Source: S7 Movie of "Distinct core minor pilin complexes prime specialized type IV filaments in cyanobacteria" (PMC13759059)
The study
The cyanobacterium Synechocystis sp. PCC 6803 makes type IV pili, thin surface filaments built mainly of the major pilin PilA1, and also encodes many low-abundance minor pilins. The authors delete minor pilin genes and compare motility, aggregation, DNA uptake and the pili themselves.

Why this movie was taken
It is the example for the ΔpilX3 mutant (lacking the minor pilin PilX3) in a set of seven movies of wild type and mutants, used to look at pilus number, length and dynamics. All strains carry PilA1(T77C), whose added cysteine is labelled with Alexa Fluor 488 maleimide (green; pili). Chlorophyll autofluorescence shows the cell bodies (presumably the red/orange channel; the caption does not give colours). Live cells were immobilised on a 2% agar pad and imaged by confocal microscopy. Single panel; one image every 2 s for 10 s, with about 6 distinct images repeated in the file; playback 5x real time. Clock printed in the frames. Scale bar 5 µm.

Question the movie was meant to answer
What do the labelled pili on ΔpilX3 cells look like, and do their number or length change over 10 s?

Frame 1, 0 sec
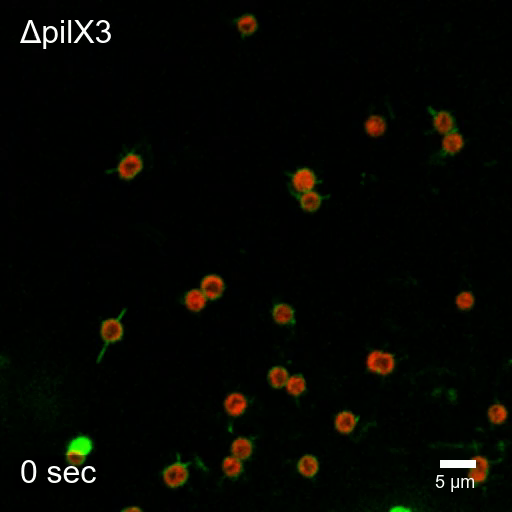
Synechocystis cells are spherical cyanobacteria that move by twitching. A membrane machine draws PilA1 subunits from the inner membrane and, powered by the ATPase PilB1, stacks them into a filament that leaves through the PilQ secretin; PilT1 drives retraction, returning subunits to the membrane. In other type IV systems, minor pilins help start assembly or sit at the tip, adjusting pilus number or function. Here the cells lack PilX3, and the maleimide-labelled cysteine on PilA1 shows whether they still build pili and whether these lengthen or shorten within 10 s.

The mutant clearly still assembles and exports PilA1 filaments, so PilX3 is not essential for piliation. One cell carries two straight pili on nearly opposite sides, roughly 2 and 3 µm long; several others bear short projections, and some show none in this optical plane. Single pili are only nanometres wide, so the thicker strands may be bundles. Labelled wisps away from cells are probably shed or out-of-focus pili. Chlorophyll is strongest near the periphery of many cells, as expected for thylakoids, and paired cells are probably dividing or recently divided. Two bodies, one at lower left and one cut by the lower edge, label intensely throughout but have little chlorophyll signal, so they are probably dead or damaged cells that let dye reach internal thiols. One frame cannot reveal dynamics.

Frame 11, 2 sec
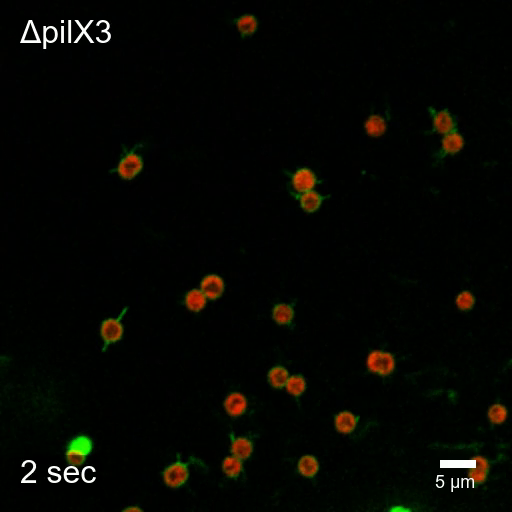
The ΔpilX3 cell with two opposed pili now appears to be retracting one of them. Its longer pilus goes from about 3.3 to 1.65 µm in 2 s without changing direction, while the opposite one does not shorten and its tip even moves out slightly, from about 1.9 to 2.2 µm. The loss averages about 0.8 µm/s, near the slower of the two speeds measured for single gonococcal pili, about 1 and 2 µm/s (PMC3691265). At the roughly 1 nm rise per subunit known from other pili, PilT1 would be returning some 1,600 PilA1 subunits to the membrane for each filament in the strand. One pilus shortening alone suggests that each machine is controlled separately.

The cell body does not move, so the retracting tip was probably free, or the pull was too weak to shift an immobilised cell. No broken piece lies nearby, but the distal part could have tilted out of the optical plane.

The upper-left cell may be doing the same: its sideways projection shortens from about 1.5 to 1.0 µm while still pointing the same way.

Beside the lower paired cells, an isolated labelled fragment is replaced by a strand reaching a cell. This is probably a flexible pilus swinging into focus, so new growth cannot be claimed. Most other pili change little.

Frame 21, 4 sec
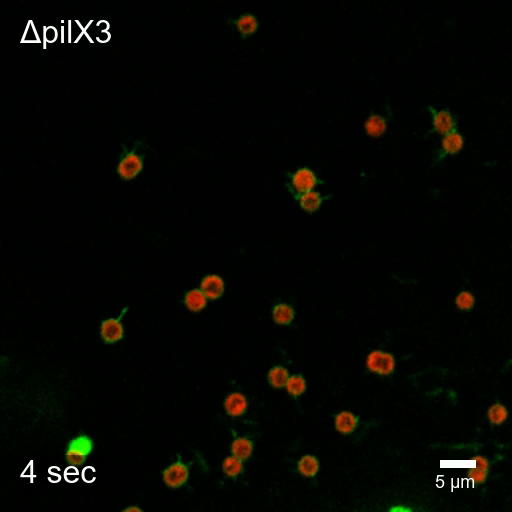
The ΔpilX3 cell has now almost completely withdrawn the pilus that was shortening, so the retraction reading gets stronger. The filament goes from about 1.65 µm to a labelled bump of at most 0.4 µm on the cell edge, following its stepwise loss from 3.3 µm. An average of at least 0.6 µm/s fits continued PilT1-driven disassembly, and the true speed could be higher if it finished before this frame. The residual label may be a short stub, or PilA1 returned to the membrane near the machine. Tilting out of focus remains possible, but two successive decreases along one direction make it less likely.

The opposite pilus keeps its length of about 2.2 µm and only bends slightly, so retraction in this cell is still confined to one side. The upper-left cell finishes losing its sideways projection, which has gone from about 1.5 to 1.0 µm and now to almost nothing, while the pili on its upper side remain. That stepwise loss makes a second retraction fairly likely, although movement out of the plane is not excluded. If these are retractions, the motor works without PilX3, although one mutant movie cannot show normal frequency or force. No clear new pilus appears.

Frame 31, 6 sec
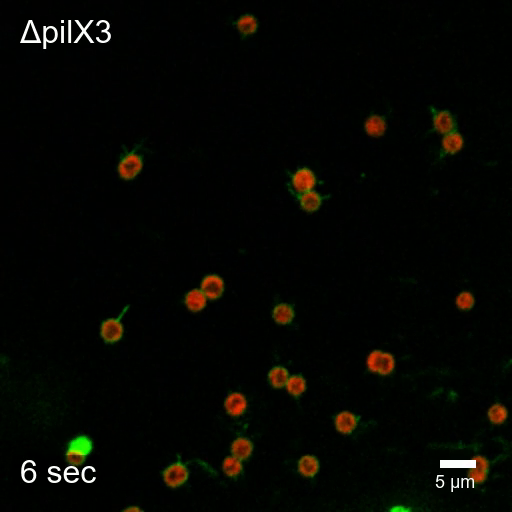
The ΔpilX3 cell that withdrew its pilus does not rebuild it in these 2 s: only the small labelled bump remains at that site. The machine may be idle after retraction, or any new filament is still too short to resolve.

Its opposite pilus changes from slightly kinked to straight, with its tip about 0.3 µm farther from the cell, at about 2.5 µm. This is the second outward step of that size, after the one between 0 and 2 s. PilB1-driven addition of PilA1 could contribute, but straightening or a tilt into the optical plane could explain so small a change, so extension is only a candidate.

Beside the lower-left cell that bears short pili, faint wisps resolve into a curved strand about 4–5 µm long that seems to reach the cell. It is probably a flexible existing pilus or bundle drifting into focus, since its outer part was already partly visible. The strand at the lower pair is again fainter and broken up, which supports the earlier reading of swinging through focus. The cells stay in place, and retraction in one cell remains the clearest dynamic event.

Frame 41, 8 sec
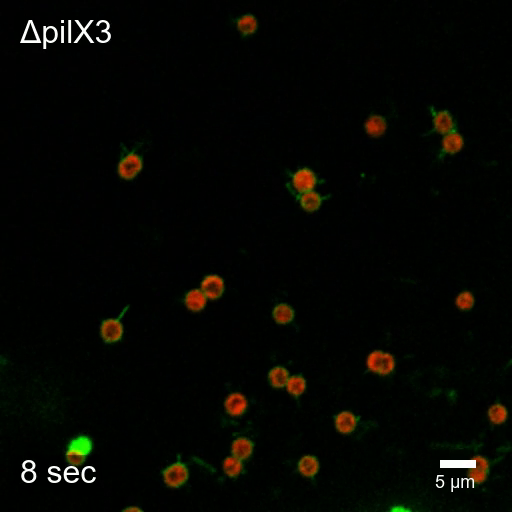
The ΔpilX3 cell that withdrew one pilus now holds steady. Its remaining pilus keeps almost the same length, direction and labelling, about 2.5 µm. The tip advance seen in the last interval does not continue, so any PilB1-driven growth here is intermittent; a pause alone cannot separate that from straightening or tilt. No filament reappears at the retraction site, so that machine has gone about 4 s without visibly rebuilding a pilus.

Beside the lower-left cell, the curved strand becomes a straighter segment of about 4 µm with a clear gap from the cell. The earlier suggestion that it reached the cell is therefore less secure: it may be a shed filament drifting nearby, or an attached one whose base has left focus. That cell's short pilus also changes from forked to nearly straight, probably by bending in the surrounding fluid.

Most other cells keep similar short pili, so piliation persists without PilX3 while visible motor activity stays sparse.

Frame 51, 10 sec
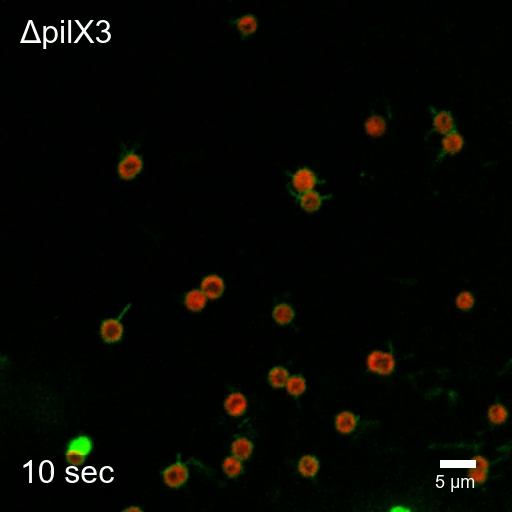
One ΔpilX3 cell now shows a pilus that was not there 2 s ago. The two-lobed, probably dividing cell at right of centre gains a projection about 1.5–2 µm long, joined to its edge. PilB1-driven extension at nearly 1 µm/s is conceivable, but no shorter intermediate was caught; a faint unattached wisp lay just off that edge at 8 s, so an existing pilus swinging into focus would explain it as well. The faint strand beside the single cell nearest the upper-right pair sharpens again at the place where it was visible from 0 to 4 s, so this is a return to focus rather than growth.

The cell that withdrew one pilus still has not rebuilt it after about 6 s. Its opposite pilus lengthens again, from about 2.5 to 2.8 µm, the third outward step of roughly 0.3 µm. It has gained about 0.9 µm since 0 s with little change of direction and no return, so slow or intermittent extension is now a serious candidate, alongside gradual tilt into the plane.

Beside the lower-left cell, the drifting strand dims, bends and again lies close to the cell surface, so a flexible attached pilus becomes somewhat more likely than a shed one, though its base remains unresolved.

Over 10 s, these cells keep PilA1 pili and one shows convincing retraction without PilX3. Whether pilus number or length is altered requires comparison with wild type.

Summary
*Synechocystis* builds type IV pili by stacking PilA1 from the inner membrane, powered by PilB1, and PilT1 drives the reverse. Here ΔpilX3 cells still make PilA1 pili: at 0 s several bear short projections, and one carries two on nearly opposite sides. That cell probably retracts its longer pilus, from about 3.3 µm at 0 s to 1.65 µm at 2 s and a small bump by 4 s, with no regrowth by 10 s. Its opposite pilus stays out, and its tip advances in three small steps (0–2, 4–6 and 8–10 s) from about 1.9 to 2.8 µm; slow extension is possible, alongside straightening or tilt. The upper-left cell also loses a sideways projection in steps, about 1.5 µm at 0 s, 1.0 µm at 2 s and almost nothing at 4 s, a likely second retraction. At 10 s, a projection appears on the two-lobed cell. The strand near the upper-right single cell was already visible from 0 to 4 s, so its return suggests focus changes rather than growth. Cell bodies stay still.

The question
Partly answered. ΔpilX3 pili appear as thin, straight or flexible strands, mostly short projections up to about 1 µm, with some of 2–3 µm. Their number per cell varies, and some cells show none in this optical plane. Two pili on different cells shorten stepwise and essentially disappear by 4 s, and stay absent to 10 s. Growth is not clearly shown: the 0.9 µm tip advance and the new projection at 10 s are only candidates. Most other cells change little, so the number of pili in view hardly changes over 10 s. In the companion wild-type movie, pili are of similar length, and one cell behaves alike: one of its pili shortens from about 1.8 to 0.5 µm while its neighbour goes from about 2.5 to 3.0 µm. Shortening of single pili is therefore not peculiar to the mutant. The wild-type field has some more heavily labelled cells, more projections per isolated cell (about 2.6–2.8 against 1.7–2.0) and more loose filaments, but labelling strength differs and this is one field of each. Single planes and 2 s sampling cannot tell whether losing PilX3 alters pilus number, length or activity.

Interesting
1. One cell probably retracts one pilus while keeping, perhaps extending, another, and a wild-type cell does the same. Motors may engage machines individually, without needing PilX3, or the second pilus may be held by the agar. I am fairly confident of the shortening, but not of the cause. Faster three-dimensional imaging with labelled PilT1, and a ΔpilT1 control, would test it.

2. The upper-left cell's pili lie mostly on one side from 4 s, once its sideways projection has gone. In other work, *Synechocystis* pili are thought to surround the cell while PilB gathers in a crescent toward the direction of movement (PMC12288463), so this could be polarity surviving without PilX3. Confidence is low, because pili outside the plane are missed. Z-stacks with labelled PilB1 under directional light would test it.

3. Two bodies label intensely throughout, one at lower left and one at the lower edge, and both have little chlorophyll signal. Dead or leaky cells that let maleimide reach internal thiols are likely; a dense surface PilA1 layer would not explain the lost chlorophyll. The wild-type movie has a similar body, so it is probably not a PilX3 effect. Confidence is moderate. A membrane-integrity dye, plus labelling cells without the PilA1 cysteine, would test it.

